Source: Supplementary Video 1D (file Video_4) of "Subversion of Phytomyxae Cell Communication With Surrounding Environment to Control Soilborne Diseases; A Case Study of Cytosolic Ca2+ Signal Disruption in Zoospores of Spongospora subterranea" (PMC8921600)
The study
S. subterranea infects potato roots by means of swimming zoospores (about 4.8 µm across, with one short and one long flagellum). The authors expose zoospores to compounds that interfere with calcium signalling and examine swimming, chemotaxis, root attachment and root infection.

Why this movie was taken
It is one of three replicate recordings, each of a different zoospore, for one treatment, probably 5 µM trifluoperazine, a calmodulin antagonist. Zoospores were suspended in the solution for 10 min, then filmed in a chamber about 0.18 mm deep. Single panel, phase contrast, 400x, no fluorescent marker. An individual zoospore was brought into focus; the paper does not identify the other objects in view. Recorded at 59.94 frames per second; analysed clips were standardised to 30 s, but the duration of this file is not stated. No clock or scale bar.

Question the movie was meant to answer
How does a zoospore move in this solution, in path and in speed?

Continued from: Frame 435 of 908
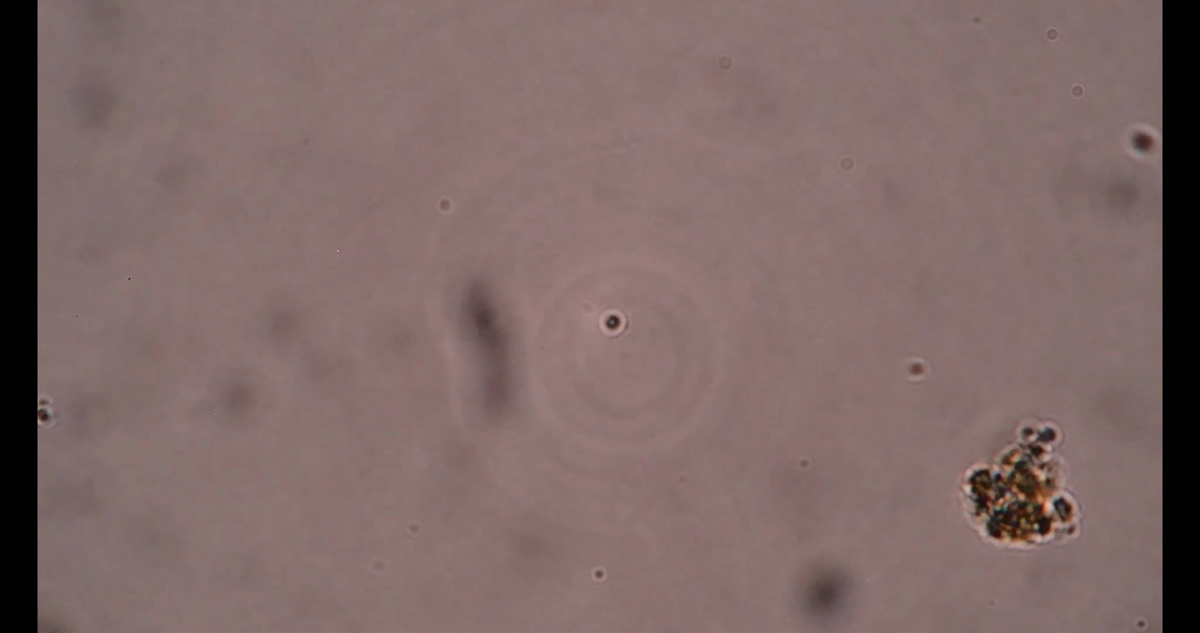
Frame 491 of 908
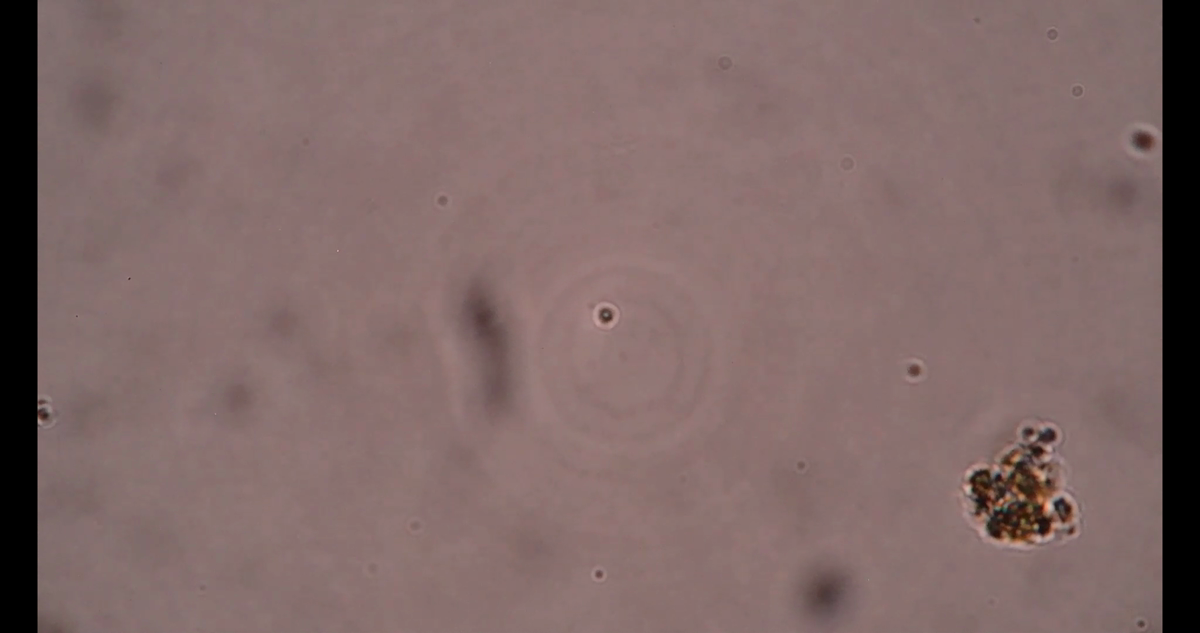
The zoospore creeps, then swims a short run, so its thrust still comes and goes. For about 1.3 s it makes only about 1.8 µm, near 1.5 µm/s. Diffusion would typically give about 0.7 µm and several free particles shift by around 1 µm, so much of this creep may be passive. In the last 0.5 s it covers about 3 µm, near 5–6 µm/s. Neither diffusion nor flow explains that run, because free particles make no matching move and the lobed cluster stays fixed.

The run curves clockwise, consistent with the earlier bias, but so short an arc cannot establish a new loop. This second slow spell ending in renewed movement shows that the motors can still deliver their usual looping speed. Intermittent or mutually opposed flagellar beating is probable, and disturbed calmodulin control could cause it; a flagellum catching on and slipping from the glass would also give stick-and-release motion. The body remains intact, with a brighter centre at the end that may reflect tilt or a small rise in depth.

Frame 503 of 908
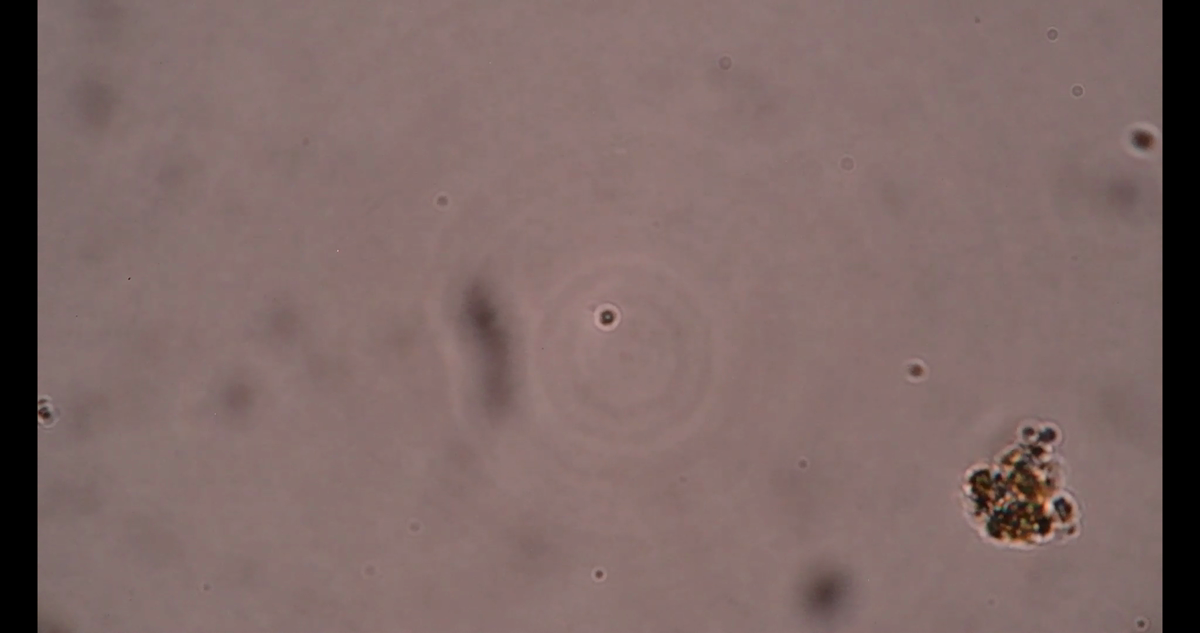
The zoospore has stalled again straight after its run, so that spell of thrust did not start a new loop. Over 0.4 s the cell shifts only about 0.5–0.8 µm, partly back the way it came, whereas its previous pace would have carried it about 2 µm. Diffusion would typically account for roughly 0.4 µm of this, and measurement error could cover the rest. Smaller free particles move up to about 0.7 µm in different directions, so the shift shows neither flow nor clear swimming.

Because drag leaves a cell this small no momentum to coast on, the halt means net thrust fell almost as soon as the run ended. The flagella, still unresolved, probably paused or began opposing each other, though a flagellum catching on the glass would stop the cell as abruptly. Disturbed calmodulin control could underlie such stop-and-go beating, but this brief pause does not test it. The cell stays in focus and its outline is intact.

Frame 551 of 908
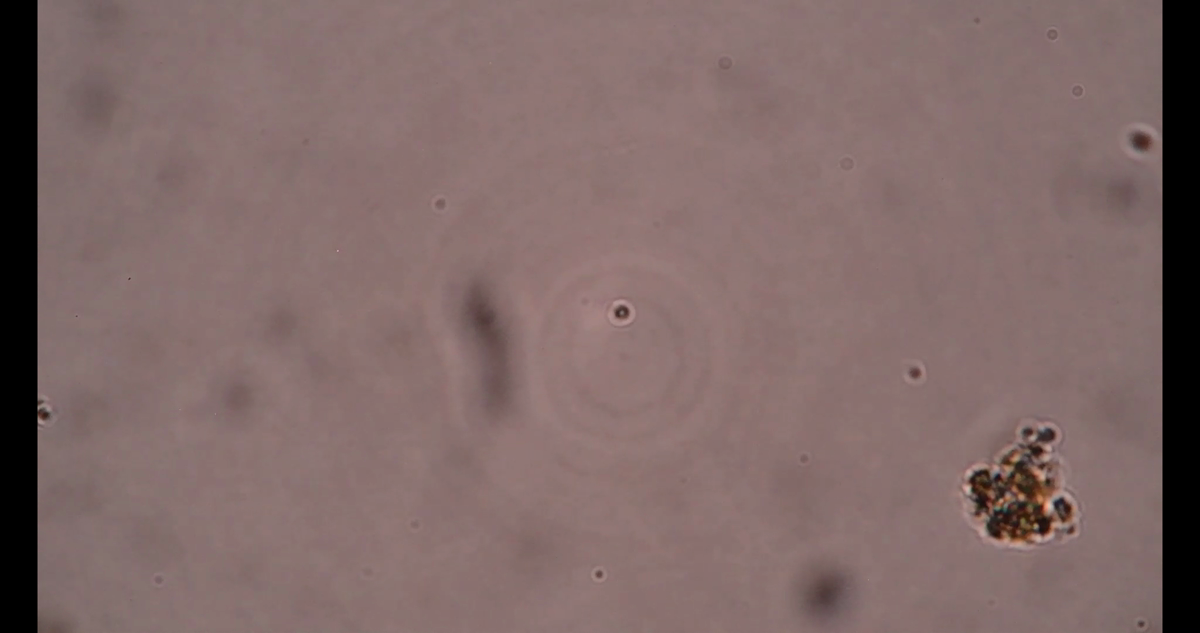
The zoospore is swimming again after its brief stall, and its path bends clockwise as before. Over 1.6 s it moves about 5 µm net, near 4 µm/s along its path, well beyond the 0.8 µm or so that diffusion would typically give. It starts at about 3 µm/s for 0.9 s, then quickens to around 5–6 µm/s. Its heading turns through roughly a third of a circle, too little to count as a new loop.

A tiny particle that lay beside the cell stays behind and shifts slightly the other way, so local flow is not carrying the zoospore; flagellar currents may have pushed the particle, but diffusion would suffice.

The same turning direction after another stall supports a lasting imbalance in flagellar thrust, with beat strength that rises and falls. Disturbed calmodulin control could produce both, though contact with the glass still could too. The intact cell's repeated recovery fits a reversible pause better than encystment.

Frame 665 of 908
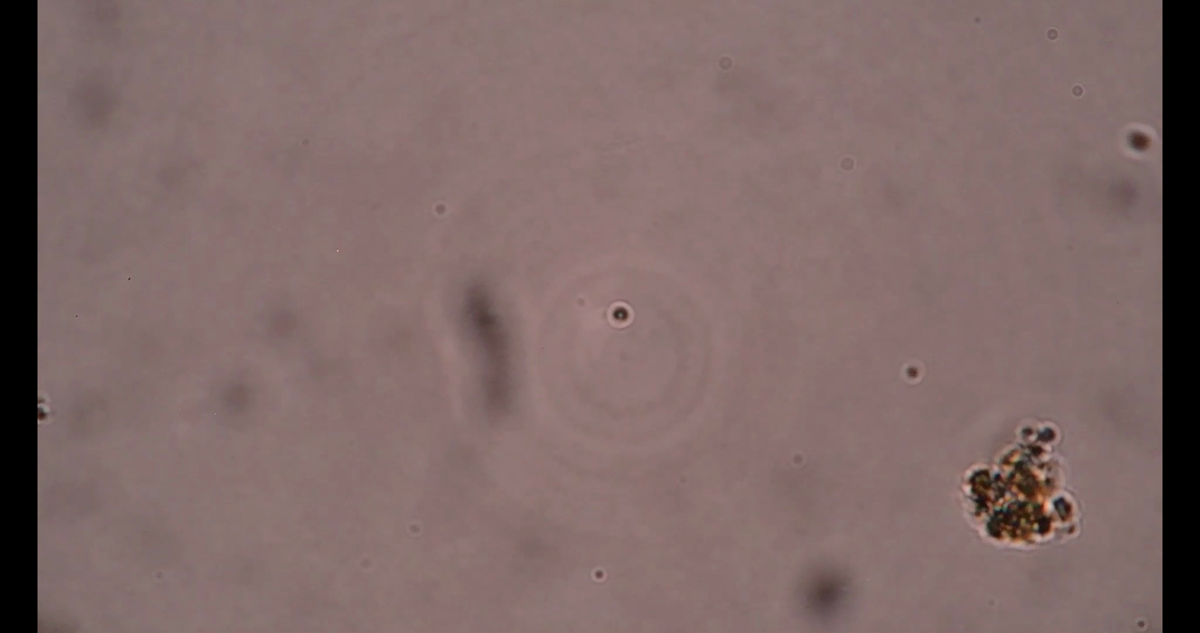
The zoospore completes another clockwise loop, so the bend in the last note did lead into a full circle. Over 3.8 s it makes about one turn and ends within roughly 0.6 µm of its start. The loop is a little over one body diameter across and the path about 15–17 µm, averaging near 4 µm/s. The tiny particle beside it shifts only slightly and does not circle, so the cell's own flagella drive the motion.

Speed varies around the loop, from nearly 8 µm/s in the first 0.7 s to a slow spell below 3 µm/s before it picks up again. A small speck at the halo's edge swings clockwise with the cell through about half a turn, staying on the side facing the middle of the loop. Cell and speck thus revolve about a shared centre like two ends of a rod, which suggests the speck is a flagellum or clinging particle and that the body turns in step with its path. Circling with a lasting flagellar imbalance would do this, possibly from disturbed calmodulin control, and so would pivoting on a point of attachment. The turn takes longer than the earlier 2.7 s and its radius differs, so handedness is more stable than pace, and a rigid tether is unlikely; a slack attachment or glass-induced circling remains possible.

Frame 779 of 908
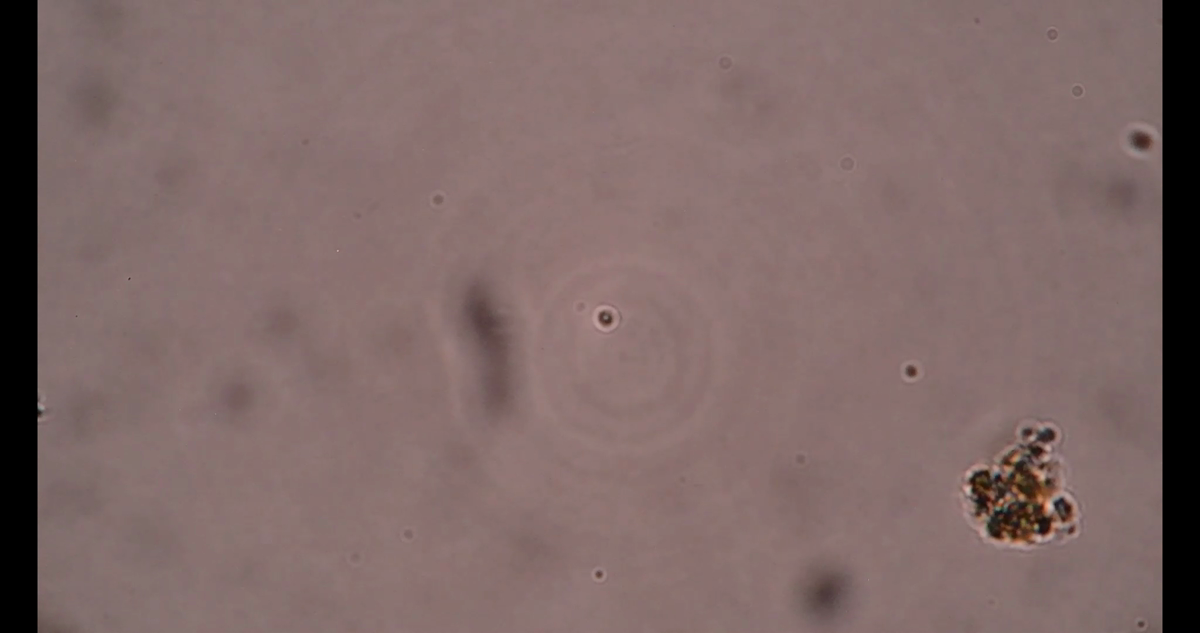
The zoospore slows and does not close another loop: it starts a clockwise bend but leaves it open. Over about the first 2.6 s its heading swings through roughly 140° at about 3 µm/s. It then bends slightly the other way and wavers back and forth for about 1.2 s, making little more than 1 µm of net progress, which diffusion could largely explain. Overall it follows about 8–10 µm of path in 3.8 s, a little over 2 µm/s, and ends about 5 µm from its start, across the loop. Smaller free particles shift up to about 3 µm in unlike directions, so shared flow is unlikely, although diffusion adds uncertainty to the late path.

The speck at the halo's edge keeps turning clockwise with the cell for about another half-turn, then halts when the cell does, which supports its being attached. The flagella probably deliver less thrust now. Weaker or opposed beating through disturbed calmodulin control is one possible cause; fatigue or drag from the glass are others. Earlier pauses reversed, and the outline remains intact, so this slowing alone does not indicate encystment.

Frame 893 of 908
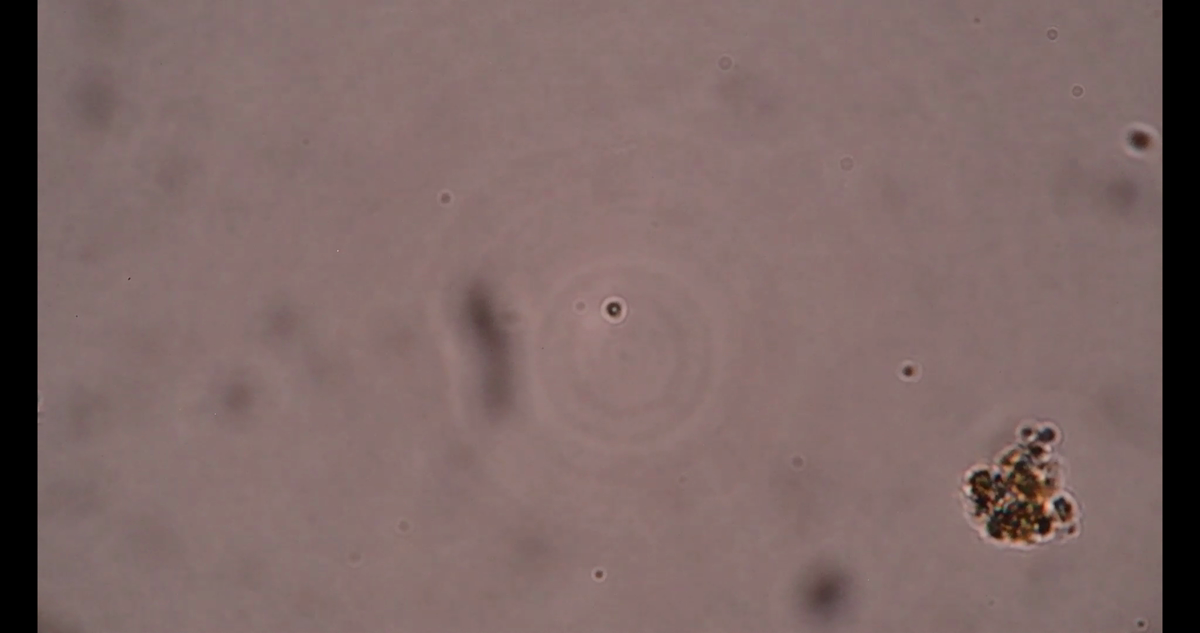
The zoospore still propels itself weakly, but its path is no longer a smooth clockwise arc. Over 3.8 s it ends about 4 µm from its start, when diffusion would typically give a little over 1 µm. Its clearest push, near 3–4 µm/s, follows a turn to the left. It then nearly stalls for about 1.5 s, doubles back about 1 µm and sets off again. The left turn and the small backtrack break the clockwise pattern, though the backtrack is too close to diffusion plus measurement error to call a counterclockwise loop.

Underneath, some of the clockwise bias persists: the cell still works its way clockwise around the middle of its old loops by about a quarter-turn, and the speck at its edge turns by about the same amount, pausing while the cell stalls. Averaging about 1.8 µm/s along its path, the cell is a little slower than in the last note. The tiny particle beside it stays put and other free particles drift in unlike directions, so flow is unlikely. The flagella probably give weak, changeable thrust. Disturbed calmodulin control could cause this; intermittent contact with the glass could too. The body remains intact, with no sign of lysis.

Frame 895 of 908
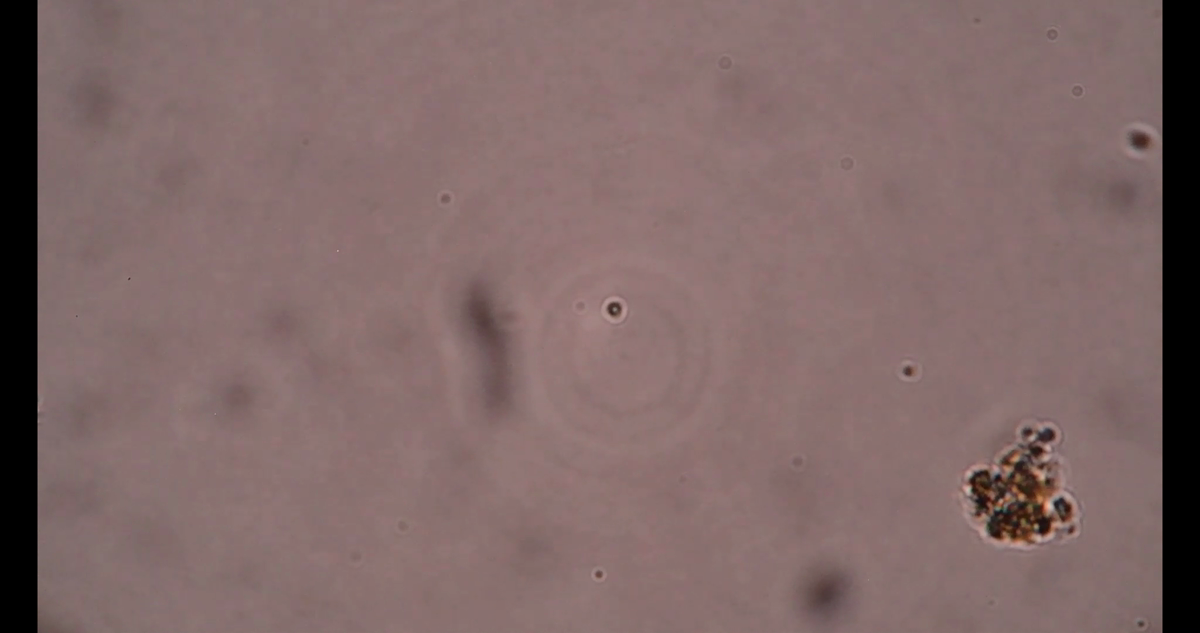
The zoospore does not visibly change over these two frames: its body stays within about 0.2 µm of where it was, no more than diffusion and measurement error would give. In about 0.07 s, its recent average of about 2 µm/s would carry it only about 0.1 µm, so the frames cannot tell weak swimming from a pause. A fast stretch like the earlier ones, near 8 µm/s, should have moved it about 0.5 µm, so the cell is probably not making a strong lurch in the plane of focus at this instant.

The interval is too short to test either steering or calmodulin's part in it, and the weak, changeable thrust described in the last note still stands. The cell's intact outline and halo show no sign of lysis.

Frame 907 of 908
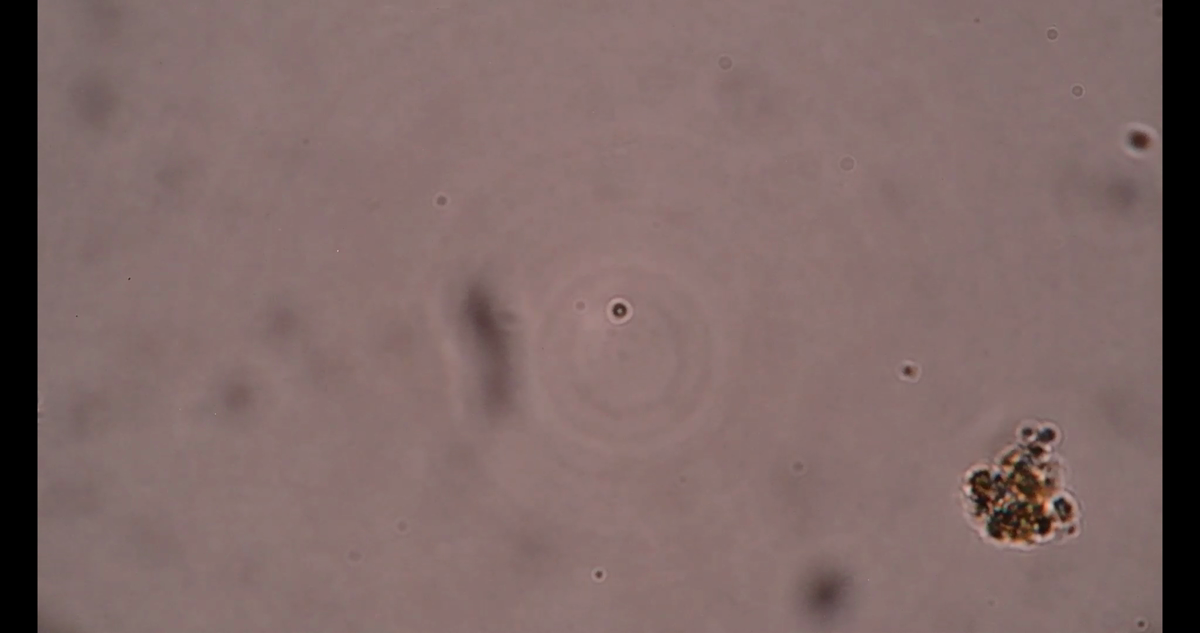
The zoospore is making headway again as the movie ends, so its flagella still deliver net thrust after about 30 s. Over 0.4 s it advances about 1.5 µm in small, same-direction steps, near 4 µm/s and about twice its recent average. Diffusion would typically give about 0.4 µm. The tiny particle beside it stays put and another free particle shifts the opposite way, so flow is unlikely. The path is nearly straight but too short to show a turning bias. The centre brightens slightly, perhaps from tilt or a small change in depth.

Across the movie, this cell circles, stalls and makes short runs, mostly clockwise but not always, and never leaves an area little wider than its own body. That pattern suggests working motors with poorly sustained, uneven thrust, and the repeated recovery argues against encystment so far. Disturbed calmodulin control could explain it, but glass contact could too; one cell cannot separate them without the water controls. Such motion would search little water for a root.

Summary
A zoospore swims by beating two unequal flagella; calcium, partly through calmodulin, probably tunes their balance and so its steering. This cell, presumably in trifluoperazine, starts at 8–9 µm/s but is already turning, and circles clockwise about two and a half times, in loops about one body diameter wide or less, by 7.1 s. It makes almost no headway from about 7.7 to 8.9 s, moves almost straight until 10.7 s and loops again by 14.5 s. It creeps, makes a short run at about 16 s and stalls, then bends clockwise and completes another loop by 22.2 s. Later bends stay open and slower, with one left turn before 29.8 s, and it is still advancing at 30.2 s. It ends about 1 µm from its start, intact, with no visible sign of encystment. Neither flagellum is resolved, but a faint speck near the cell's edge turns clockwise with it, even while its path is nearly straight. Speeds assume a 4.8 µm body and about 30 frames per second, because this clip and its sister clips have 900–908 frames, matching the standard 30 s; at 59.94 frames per second they would double.

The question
Largely answered for this cell. It moves in small, mostly clockwise loops broken by pauses and short runs, and stays within an area about 6 µm across. Its average path speed is about 3–3.5 µm/s (roughly 4–6 while looping, peaks of 8–10), and net travel is almost nil. Frames 1–33 show the opening turn, 33–215 circling, 231–269 the pause, 321–435 and 551–665 renewed loops, and 665–907 weaker, less regular movement. Two sister clips that file order makes water controls also show looping cells, but at about 40–50 µm/s in steady loops about 19–26 µm wide, each taking about 1.4 s, one clockwise and one counterclockwise. Circling is therefore not the drug effect; the loss is of speed, loop size and regularity. Slow steps approach diffusion and measurement error, and depth is not measured. The treatment is inferred, so calmodulin inhibition is not shown to be the cause.

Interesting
1. Another clip in the presumed trifluoperazine set appears to show this same zoospore just before this movie: its last frame matches this first frame in the cell's place and in free particles to within about 1.5 µm. The cell then stayed in one spot for about a minute, including an earlier pause of about 10 s that reversed. Several free particles drift 5–9 µm the same way during this movie, so the cell may be held at the glass. Confidence is high in the match, low in tethering. The two clips should not count as independent replicates. Test: check the recording times, apply gentle flow, passivate the glass and image flagella at high speed.

2. In the last full loop and the bend after it, the edge speck faces the loop centre, so body and path turn together; earlier, a speck keeps turning while the cell barely advances. This could be one flagellum rotating the body without propelling it, as in turning *Phytophthora* zoospores (PMC9068220), or a pivot on the glass. Confidence is moderate in the rotation, low in its cause and in whether it is the same speck throughout. Test: label the flagella and film at high speed.

3. A clip presumed to show lanthanum also has a cell circling within about 4 µm at a similar speed, mostly counterclockwise. Slow confinement may therefore follow from weakened flagella in general rather than from calmodulin block. Confidence is low, with one cell and an inferred label. Test: track many cells per treatment in three dimensions, with drug washout and calcium imaging.

